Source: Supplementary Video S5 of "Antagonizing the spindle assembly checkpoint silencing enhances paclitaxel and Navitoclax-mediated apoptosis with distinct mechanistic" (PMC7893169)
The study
The authors use cultured human non-small cell lung cancer cells (NCI-H460) to test how lowering p31comet, a protein that helps switch off the spindle assembly checkpoint, affects mitosis and cell fate, alone or combined with paclitaxel or with Navitoclax, a small molecule that blocks the anti-apoptotic proteins Bcl-2, Bcl-xL and Bcl-w. Single cells are followed by live imaging for up to 72 h.

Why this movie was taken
It is the Navitoclax-only condition (3.5 µM, no p31comet knockdown), for comparison with control, knockdown and combined treatment. One panel, differential interference contrast (DIC), 63× objective, no fluorescent marker; grey levels show cell shape and surface relief only. Imaging is described as starting immediately after the drug was added. One frame every 10 min; the printed clock (hours:minutes) runs from 00:00 to 24:50 over 150 frames. The clip may be cropped from a longer recording, so 00:00 may not be the time of drug addition. No scale bar is visible in the frames checked.

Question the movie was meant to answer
How do cells treated with Navitoclax alone behave over time, in terms of mitosis and later fate?

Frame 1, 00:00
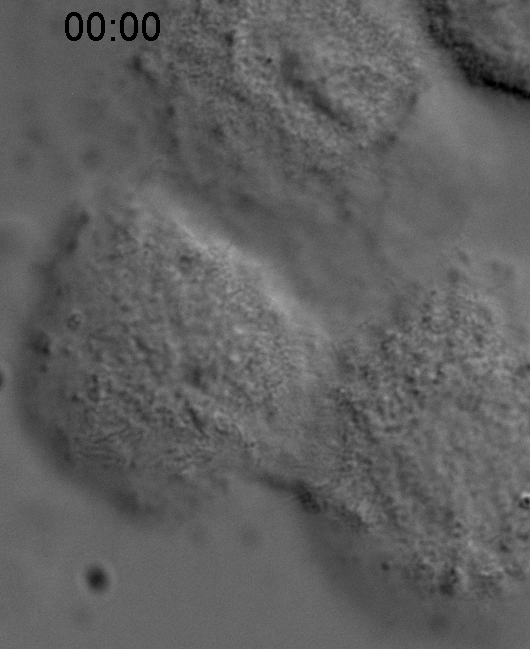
These NCI-H460 lung cancer cells are living with part of their anti-apoptotic defence blocked. Normally, Bcl-2, Bcl-xL and Bcl-w hold Bax, Bak and the BH3-only proteins in check, so mitochondria keep their cytochrome c and caspases stay off. Navitoclax occupies the BH3-binding groove of those three guardians but spares Mcl-1, which may be enough to keep an unstressed cell alive. In other work, Mcl-1 falls during prolonged mitotic arrest (PMC4868679), making such cells depend more on Bcl-xL. Here p31comet is not depleted, so the checkpoint should still switch off once kinetochores attach, letting APC/C trigger anaphase. The movie therefore asks whether Bcl-2-family inhibition alone disturbs division or survival.

At this point the cells look adherent and alive: they touch their neighbours, have a granular, organelle-rich cytoplasm, and show no blebbing or fragmentation. The central pair is thick, with margins that fall out of focus and no nuclear outline, so one or both may be in mitosis, although no chromosome plate is resolved. The flatter upper cell contains an oval region with a dark elongated bar, perhaps a nucleus with its nucleolus, although a plate cannot be excluded from one unlabelled frame. The cell at the upper right corner has a steep, thick edge, so it is probably taller and perhaps rounded, but too little is visible to call it mitotic. Drug binding and caspase activity are invisible here; only shape will report them.

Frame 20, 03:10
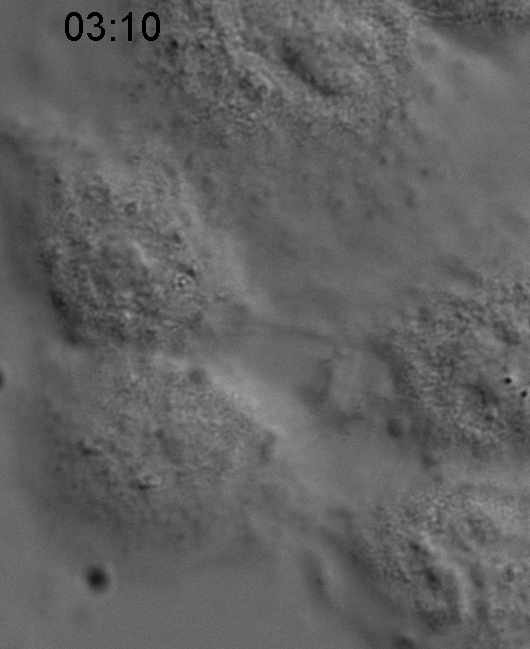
The two neighbouring cells both complete mitosis, and their four daughters then re-enter interphase: Bcl-2-family inhibition alone did not stop these divisions or kill the daughters by 03:10. At 00:20 the right-hand parent is in anaphase, with two chromosome masses drawn apart and a clear, faintly fibrous spindle zone between them; the left parent has a less distinct clear centre, probably a similar stage. By 00:30 each cell has been replaced by two round daughters lying side by side, so cytokinesis fits within about ten minutes. APC/C must therefore have triggered anaphase, as expected with p31comet present. Anaphase this early means the parents were probably already mitotic at 00:00, so total mitotic duration cannot be measured.

Fine retraction fibres span the gap between the pairs, membrane tethers left where the parents had adhered before rounding. From about 01:40 the daughters flatten as cortical tension presumably relaxes and adhesions re-form, and the fibres thin to faint strands. None blebs or fragments.

In the upper cell, the dark bar persists for three hours while the cell stays flat, favouring an interphase nucleus with a nucleolus or fold over a chromosome plate.

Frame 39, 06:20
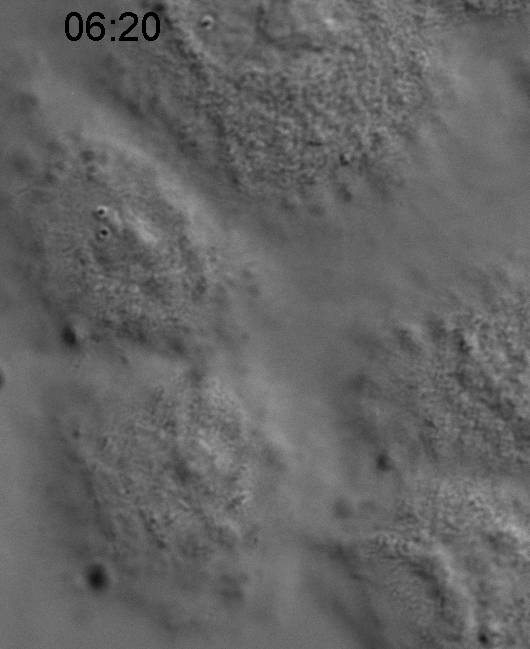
The daughters remain alive in interphase about six hours after their divisions, so finishing mitosis with Bcl-2, Bcl-xL and Bcl-w inhibited has not committed them to apoptosis. All four stay adherent, with granular cytoplasm and no rounding, blebbing or fragmentation. Mcl-1 may be holding Bax and Bak in check, but that is a guess: in other work H460 cells had little Mcl-1 and did not undergo apoptosis with this drug even when Mcl-1 was knocked down (PMC6155218), so low apoptotic priming is another explanation. Target inhibition cannot be read here.

The strands joining the left pair to the right pair persist past 04:40, then fade, and the upper one is no longer distinguishable by 06:20. Such long survival after respreading makes my retraction-fibre label less certain: they could be thin cell processes or intercellular bridges.

The upper cell's granular cytoplasm extends into the gap toward the left daughters while its nuclear region shows no matching advance, suggesting spreading, probably through actin-driven protrusion and new adhesions, though focus may exaggerate it. Small refractile vesicles or lipid droplets come and go inside the cells; they are not apoptotic blebs. No new mitosis is evident.

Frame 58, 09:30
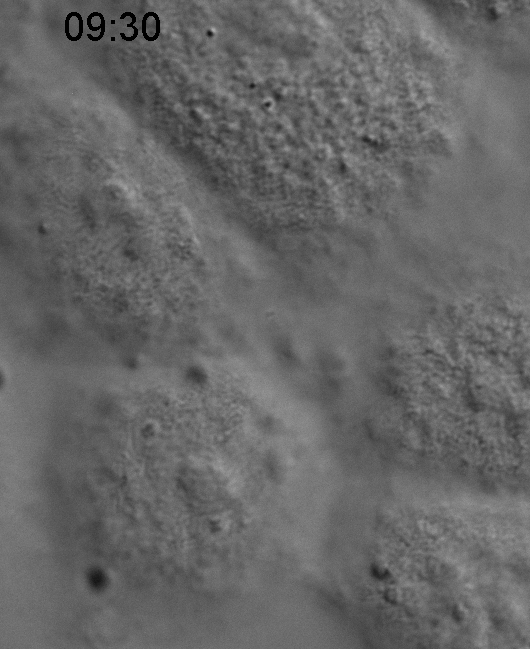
The daughter cells stay alive in interphase for about nine hours after division, so blocking Bcl-2, Bcl-xL and Bcl-w still has not pushed them into apoptosis. All four remain adherent and granular, with no rounding, sustained blebbing or fragmentation. That fits a reserve of Mcl-1, or simply too little BH3-only stress to activate Bax and Bak; these images cannot tell which.

The upper cell keeps edging its organelle-rich cytoplasm into the gap beside the left daughters, mostly after 08:00, probably by actin-driven spreading or slow migration. Its cytoplasm also looks coarser, but small focus changes would do the same, so I would not read this as mitochondrial damage.

The lower right daughter loses a curved ridge that was still clear at 08:00, perhaps as a surface or nuclear fold flattens. The small refractile vesicles still come and go, without accumulating steadily, and no cell enters mitosis.

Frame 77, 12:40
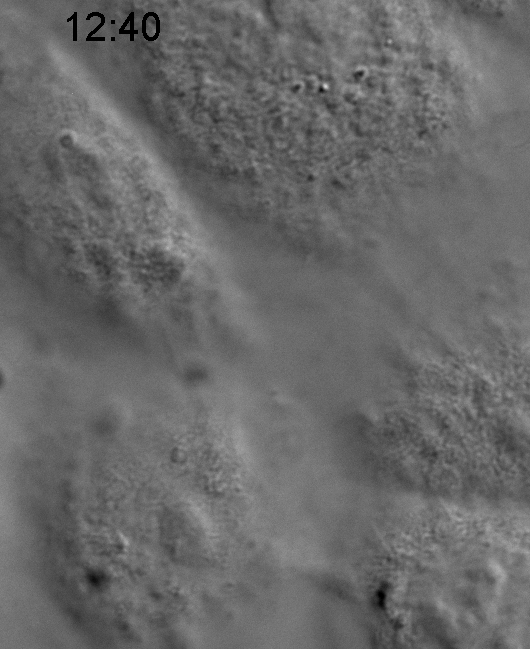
The daughters are still alive in interphase about twelve hours after dividing, and they are now behaving as motile cells. The upper left daughter is becoming more elongated along its border with the large upper cell. From about 10:30 its organelles gather more coarsely at the end facing the gap, and by 12:40 its margin forms a long oblique ridge. Its sister shifts the opposite way, carrying its nuclear region with it, so the two organelle-rich areas separate. Actin-driven protrusion, with adhesions released behind, would probably explain this; whole-cell drift is less likely, since the sisters move differently.

The upper cell stops its earlier advance: by 12:40 its granular cytoplasm has pulled back slightly from the shared border, suggesting back-and-forth spreading rather than steady migration. The dark clump at the lower right daughter's edge fades and returns, perhaps with focus or vesicle movement, so I would not call it a bleb. No cell rounds for mitosis or fragments; survival without the three guardians continues, though drug engagement remains unproven.

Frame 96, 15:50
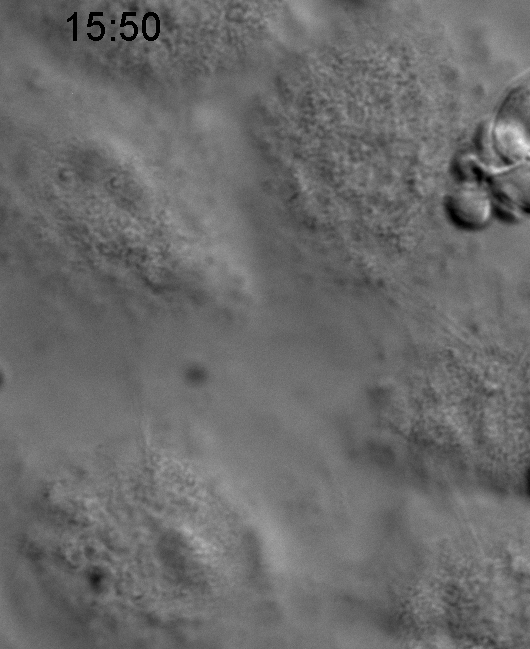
The upper cell probably divides, about 13 h into the clip. From 12:50 its centre clears of organelles, and by 13:10 a coarse band lies within the clearing, as chromosomes in a spindle region might. By 13:20 its margin steepens, small droplets come into relief, and fibres trail toward the right-hand cells. By 13:30 a cleft leaves two granular bodies where one broad cell had been, still joined by a narrow bridge; the nearer one is clearly smaller than the parent, and its partner lies mostly outside the field. It then flattens by about 14:50, much as the first four daughters did. Chromosome separation itself is not resolved, so contraction away from a hidden neighbour cannot be excluded. If this is cytokinesis, mitotic exit still works under the drug.

The lower right daughter changes at the same time: its nucleus-like profile is lost after 13:00, its surface roughens, and by 13:40 a steep cleft parts it from a bright-edged body at the field's edge. It flattens again by about 15:10. A second division is possible, but too little is in view to decide.

The upper left daughter's ridge fades as it loses contact with the upper cell, so that ridge was probably the shared border rather than true elongation. From 15:20 a cluster of smooth, refractile spheres appears at the right edge, resembling blebs or apoptotic bodies. Its origin is unseen, so Navitoclax cannot be blamed, and drifting debris remains possible. The first-division daughters still in view stay adherent, without blebbing.

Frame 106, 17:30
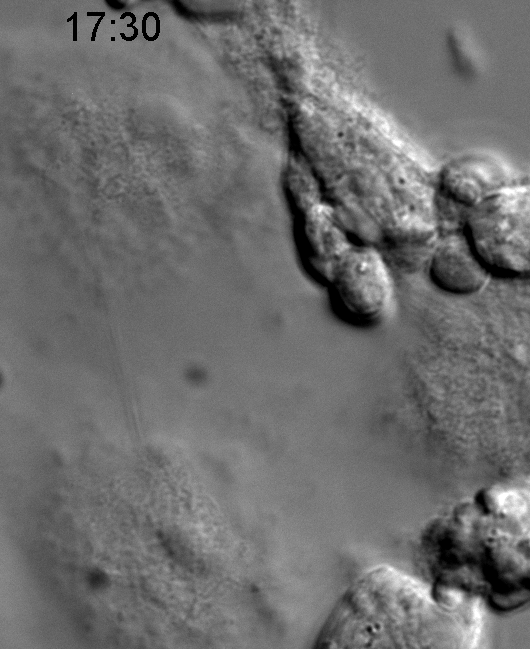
The upper cell, probably a daughter of the 13:20 to 13:30 division, now shows apoptosis-like collapse within about 2 h 40 min of separating. It is flat at 16:00, but by 16:10 it has detached, leaving taut retraction fibres and carrying smooth lobes around its margin, a switch-like onset. In other cells, Bax/Bak pores release cytochrome c, caspases cleave ROCK1, and the resulting forceful actomyosin contraction drives blebbing (PMC8087448); here that chain is inferred. One lobe stretches far out at 16:20 and is gone by 16:30, so the cortex can still draw blebs back.

By 17:00 the blebs are fewer and rounder, and by 17:30 the body draws into a wedge still anchored to material above. That could be tension along remaining adhesions, or partial recovery, so death is not proven.

The lower right cell probably follows: still spread at 16:30, it is replaced by 16:40 with a compact, lobulated mass. If it is the same cell, it collapsed from a flat state some 16 h after the first division, or about 3 h after a second one if it divided near 13:40. The left daughters and the other right daughter stay flat, showing cell-to-cell variability. The earlier spheres adjoin a granular cell body, making debris less likely.

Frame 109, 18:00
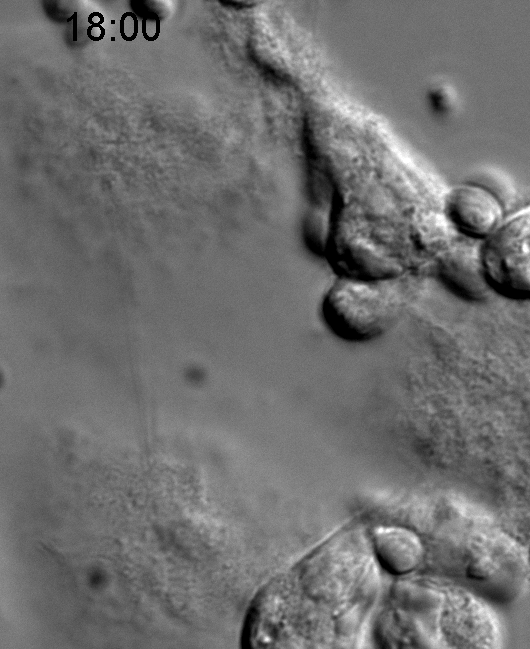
The upper cell continues its apoptosis-like remodelling without respreading, which weakens my suggestion of partial recovery. Its chain of marginal lobes partly merges into the body, while the terminal lobe becomes a teardrop by 17:50 and a nearly separate sphere by 18:00. Its neck is probably narrowing as the cortex contracts, a possible step toward an apoptotic body, although no release is visible. The body stays tethered above, so adhesion still opposes contraction.

The lower right mass changes faster: dark and lobulated at 17:30, it shows smooth spheres by 17:50 and a broader body with fewer blebs by 18:00. Such turnover suggests a cortex still remodelled by actomyosin, hence residual ATP, rather than an inert corpse. Large rounded bodies beside it come further into view; neighbouring cells or big lobes are both possible, so my daughter-cell identification remains tentative.

The left daughters and the remaining right daughter stay flat, so collapse is still asynchronous under the same drug.

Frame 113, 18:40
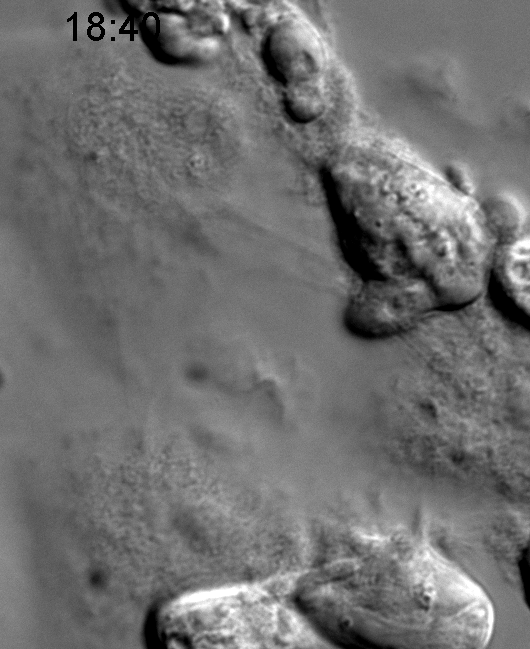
The collapsing cells are now taking blebs back in faster than they shed them. The upper cell shortens from a wedge into a compact ovoid between 18:00 and 18:20. Its flank lobes flatten into the body by 18:30, and the terminal lobe I thought was pinching off broadens and rejoins it by 18:40, so that reading was wrong. Elsewhere, actin, ezrin and myosin rebuild a cortex under a bleb's membrane and pull it in; the same process here would need ATP and an intact membrane, arguing against lysis so far. Small vesicles become more distinct in its cytoplasm, perhaps stressed endosomes or simply a better-focused surface.

The lower right cluster follows the same course: its clear sphere disappears between 18:20 and 18:30, leaving two smoother bodies with fine retraction fibres. Rounded lobes also come into view at the upper margin, suggesting another cell is blebbing.

The left daughters and the remaining right daughter stay flat. Death and recovery both remain possible for the rounded cells.

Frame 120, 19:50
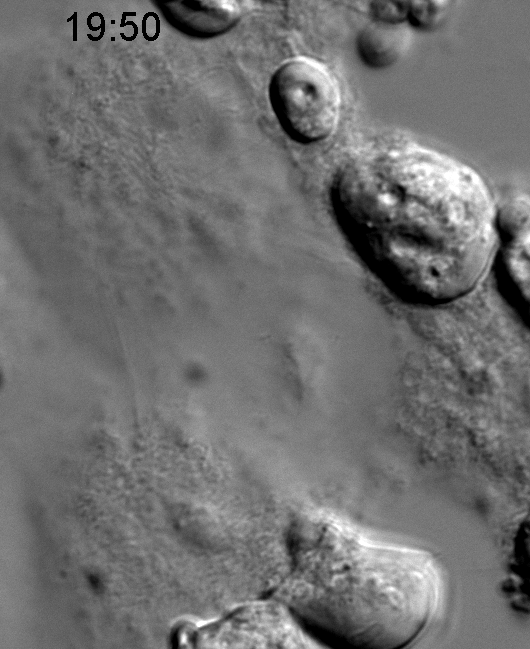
The upper cell has finished its blebbing phase: its cortex takes back the terminal lobe by about 19:00 and it settles into a smooth ovoid that barely changes after 19:30. Its cytoplasm grows coarser, with pits and vacuole-like relief, perhaps swollen endosomes or organelles crowded by contraction. The smooth outline could mean cortical repair or exhausted blebbing late in apoptosis. Mitotic rounding is less likely, since blebbing came first and no chromosome plate shows.

The small two-lobed body above it merges into one oval and loses its visible stalk by 19:40, so it may be a detached fragment or a small rounded cell.

The lower right body stays mechanically active, stretching into a pointed spindle by 18:50, then retracting between 19:30 and 19:50 into a blunt dome with a clear, organelle-poor front. That probably requires actomyosin and ATP, so it is not yet a corpse. Its neighbour makes a small bleb. The flat daughters persist, and death remains unproven.

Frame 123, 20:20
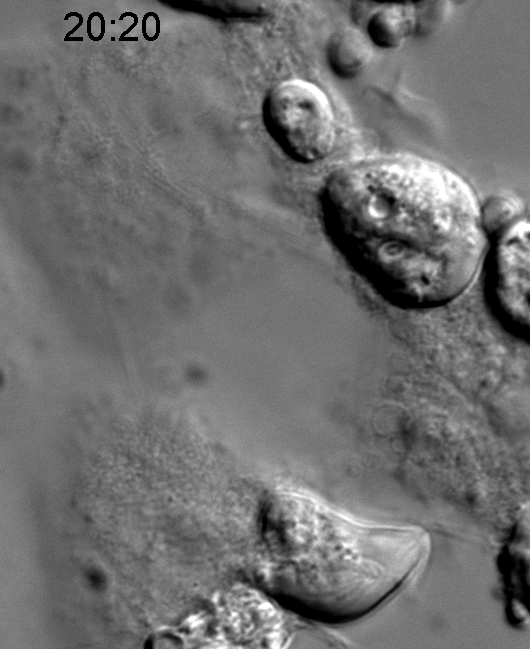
The rounded cells now diverge: one extends a broad front while its neighbour abruptly roughens. The lower right body turns its blunt dome into a wide, organelle-poor fan by 20:10, then into a curved, pointed sheet by 20:20, with granules held at the rear and a fine strand running from its tip toward the cell beside it. This resembles polarised spreading, probably driven by actin and new adhesion, and makes terminal collapse less likely for this cell; tension along the strand could also draw the tip out.

Its neighbour, fairly smooth through 20:10, becomes coarse and lobulated with marginal blebs by 20:20. That fits a sudden rise in cortical contraction, possibly apoptotic, though my notes show blebbing here can reverse.

The upper cell keeps its ovoid outline without renewed blebbing. A round, vacuole-like profile is distinct from 20:00, and a second ring appears by 20:20, perhaps swollen endosomes, although focus contributes. The left daughters stay flat.

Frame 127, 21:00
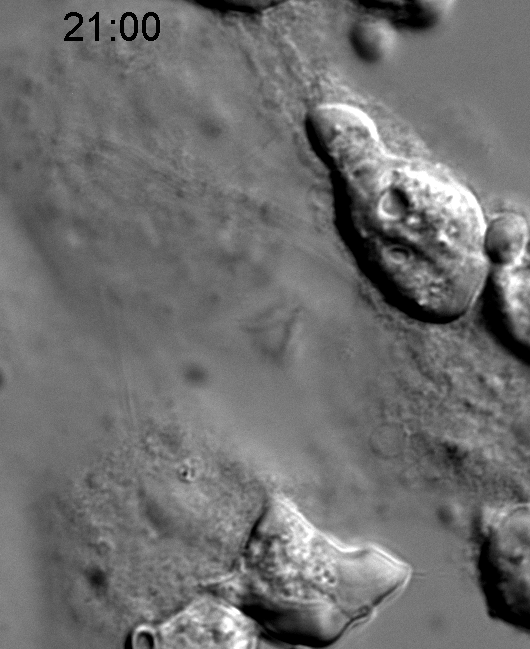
The small oval body and the upper cell draw together and come to share one outline, which makes me doubt that the body was a detached fragment or separate cell. It touches the cell by 20:30 to 20:40, and by 20:50 granular material fills a broad neck between them. Probably a thin, unseen bridge had kept it attached, and cortical tension is now pulling it back in; fusion or tight overlap could look similar without a membrane marker. The larger vacuole-like profile widens slightly and sharpens, possibly a swelling endosome. The neighbour on the right keeps the smooth bleb it has carried since before 19:50, an unusually stable one among cells whose other blebs turn over within tens of minutes.

The lower right body's spreading does not continue: its fan narrows into an angular sheet with a creased edge, still anchored at its tip, suggesting contraction against adhesions. Its roughened neighbour smooths again, keeping one rounded terminal bleb, and the lobulated cell at the right edge also becomes rounder and smoother. These contractions remain reversible, so lysis is not evident; the left daughters stay flat.

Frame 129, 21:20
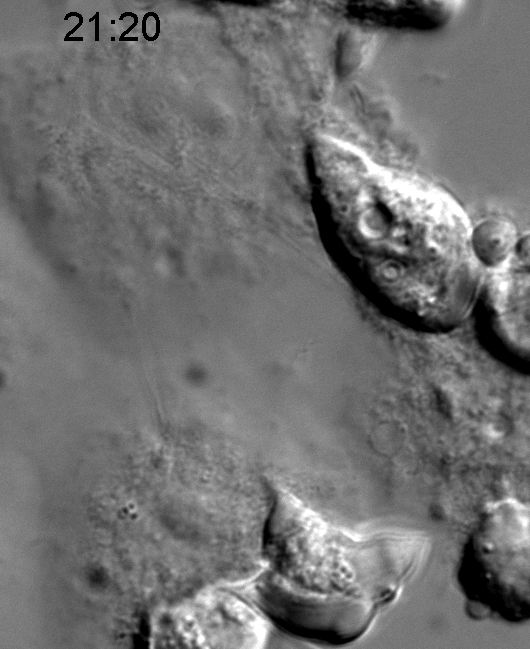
The upper cell finishes drawing in its small oval lobe: the waist between them is still notched at 21:10, but by 21:20 one granular outline tapers smoothly to a point. This strengthens the reading that the lobe was part of this cell, with cortical tension pulling it back against a remaining adhesion at the tip. A smooth, organelle-poor cap becomes clearer at the opposite end, perhaps a shallow bleb or new protrusion. The vacuole-like profiles persist without clear enlargement, so progressive swelling is not supported.

The right neighbour keeps its bleb, now with a granule inside, and a second sphere appears beside it. The cell at the lower right edge, which I had described as smoothing, becomes knobbly with small blebs from 21:10, so its quiet phase was temporary.

The lower right body thins its angular sheet again, probably by actin-driven spreading, while its neighbour's terminal bleb is gone by 21:20, possibly retracted. Such opposing behaviour still argues against general lysis; the left daughters remain flat.

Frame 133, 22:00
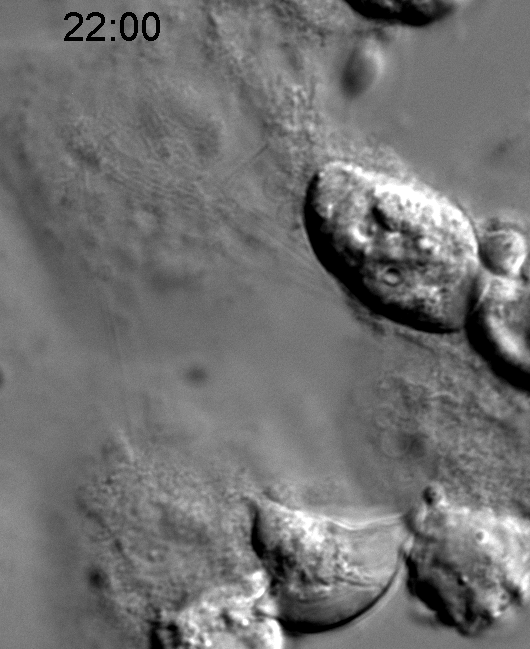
The lower right body makes contact with the blebbing cell at the lower right edge and may be hauling it inward. Its sheet narrows to a point aimed at that cell by 21:40. At 21:50 the two touch, and by 22:00 the sheet has shortened slightly while the blebbing cell has shifted further in. Adhesion plus actomyosin pulling would explain this, and the sheet's taut, concave upper edge fits tension, but independent movement of the blebbing cell is possible. That cell stays knobbly, its lobes changing from frame to frame, so its cortex is still being remodelled.

The upper cell loses its pointed end and is a blunt ovoid by 21:50, probably because its remaining tip adhesion released. Its larger vacuole-like profile blurs, through focus or collapse. The bottom neighbour coarsens into lobes again by 22:00, another contractile episode. Near the upper margin, a small oval lobe visibly separates from the cell above, possibly an apoptotic body, though a thin stalk could be out of focus. The left daughters stay flat.

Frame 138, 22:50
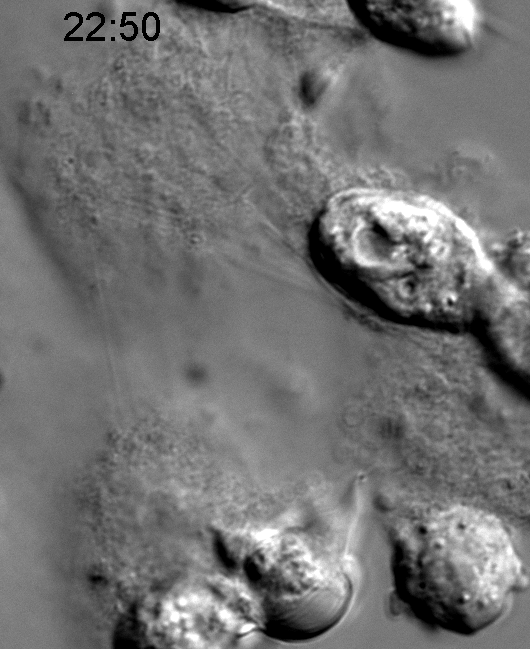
The lower right body gives up its spread sheet and contracts back toward a rounded shape. It loses contact with the blebbing cell between 22:20 and 22:30, yet its tip stays drawn out, so the tip probably had its own anchorage. That weakens my suggestion that it was hauling its neighbour. By 22:50 the sheet has collapsed to a thin tether beside an organelle-poor cap, as actomyosin contraction outpacing actin-driven spreading would produce. The freed cell becomes rounder and less knobbly, with only small marginal blebs.

The upper cell's internal crescent becomes a larger, sharper oval hollow from 22:20, possibly a swelling vacuole, though a nuclear fold or focus could contribute. Its right neighbour's bleb recedes from view, while a smooth shoulder now bridges the two cells; contact, overlap and fusion look alike here.

The small lobe near the upper margin shows fine strands at both ends at 22:40, so my "separated apoptotic body" reading was premature. The left daughters stay flat, and no rounded cell has clearly lysed.

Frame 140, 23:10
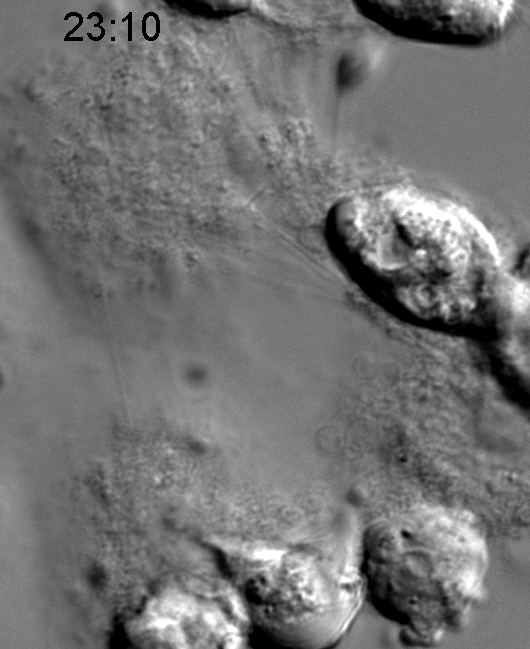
The rounded cells keep reshaping themselves, with no clear lysis. The blebbing cell at the lower right moves back against the lower right body by 23:00 and stays there. By 23:10 it grows a cluster of small blebs on its lower margin, so the calm at 22:50 was another pause in contraction. The lower right body loses its sharp tether, and its clear cap shrinks as granular cytoplasm fills more of the cell. Meanwhile it draws out a pointed shelf on the opposite side, probably through renewed spreading or tension on an older adhesion.

The upper cell's hollow becomes smaller and more angular, which weakens my swelling-vacuole reading; a fold or crowded organelles would fit better, though focus contributes. The cell also shifts slightly away from the left daughters, with taut fibres still behind it.

The small lobe near the upper margin moves sideways but shows a fine strand down to the flat cytoplasm at 23:10, so it is probably tethered rather than free. The left daughters stay flat.

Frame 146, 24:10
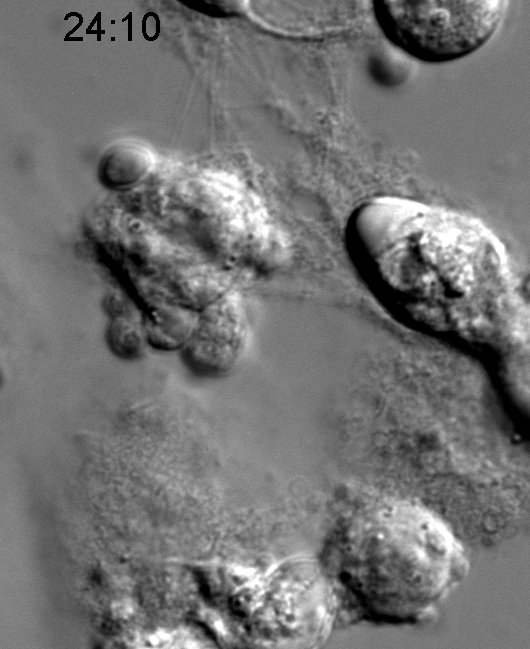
The upper left daughter, flat until 23:10, now collapses in an apoptosis-like way about 23 h after its division, so its long survival was a delay rather than lasting protection. By 23:20 its margin has pulled inward, leaving radial retraction fibres, and a nucleus-like profile shows as the body thickens. By 23:30 blebs cover its surface. This abrupt switch fits caspase-activated ROCK1 driving actomyosin contraction, probably after Bax/Bak permeabilised the mitochondria, although neither step is visible. Mitotic rounding is unlikely with such violent blebbing and no chromosome plate.

The cortex stays active: a long, finger-like lobe at 23:50 is gone by 24:00, and by 24:10 a smooth sphere and a cluster of lobes protrude from a rougher body. None has clearly detached, and earlier cells here resorbed blebs, so death is unproven.

The lower left daughter remains flat. The upper cell enlarges its clear, organelle-poor cap, possibly as a broad bleb, while its internal hollow loses definition. The lower right cell stays round with small marginal blebs.

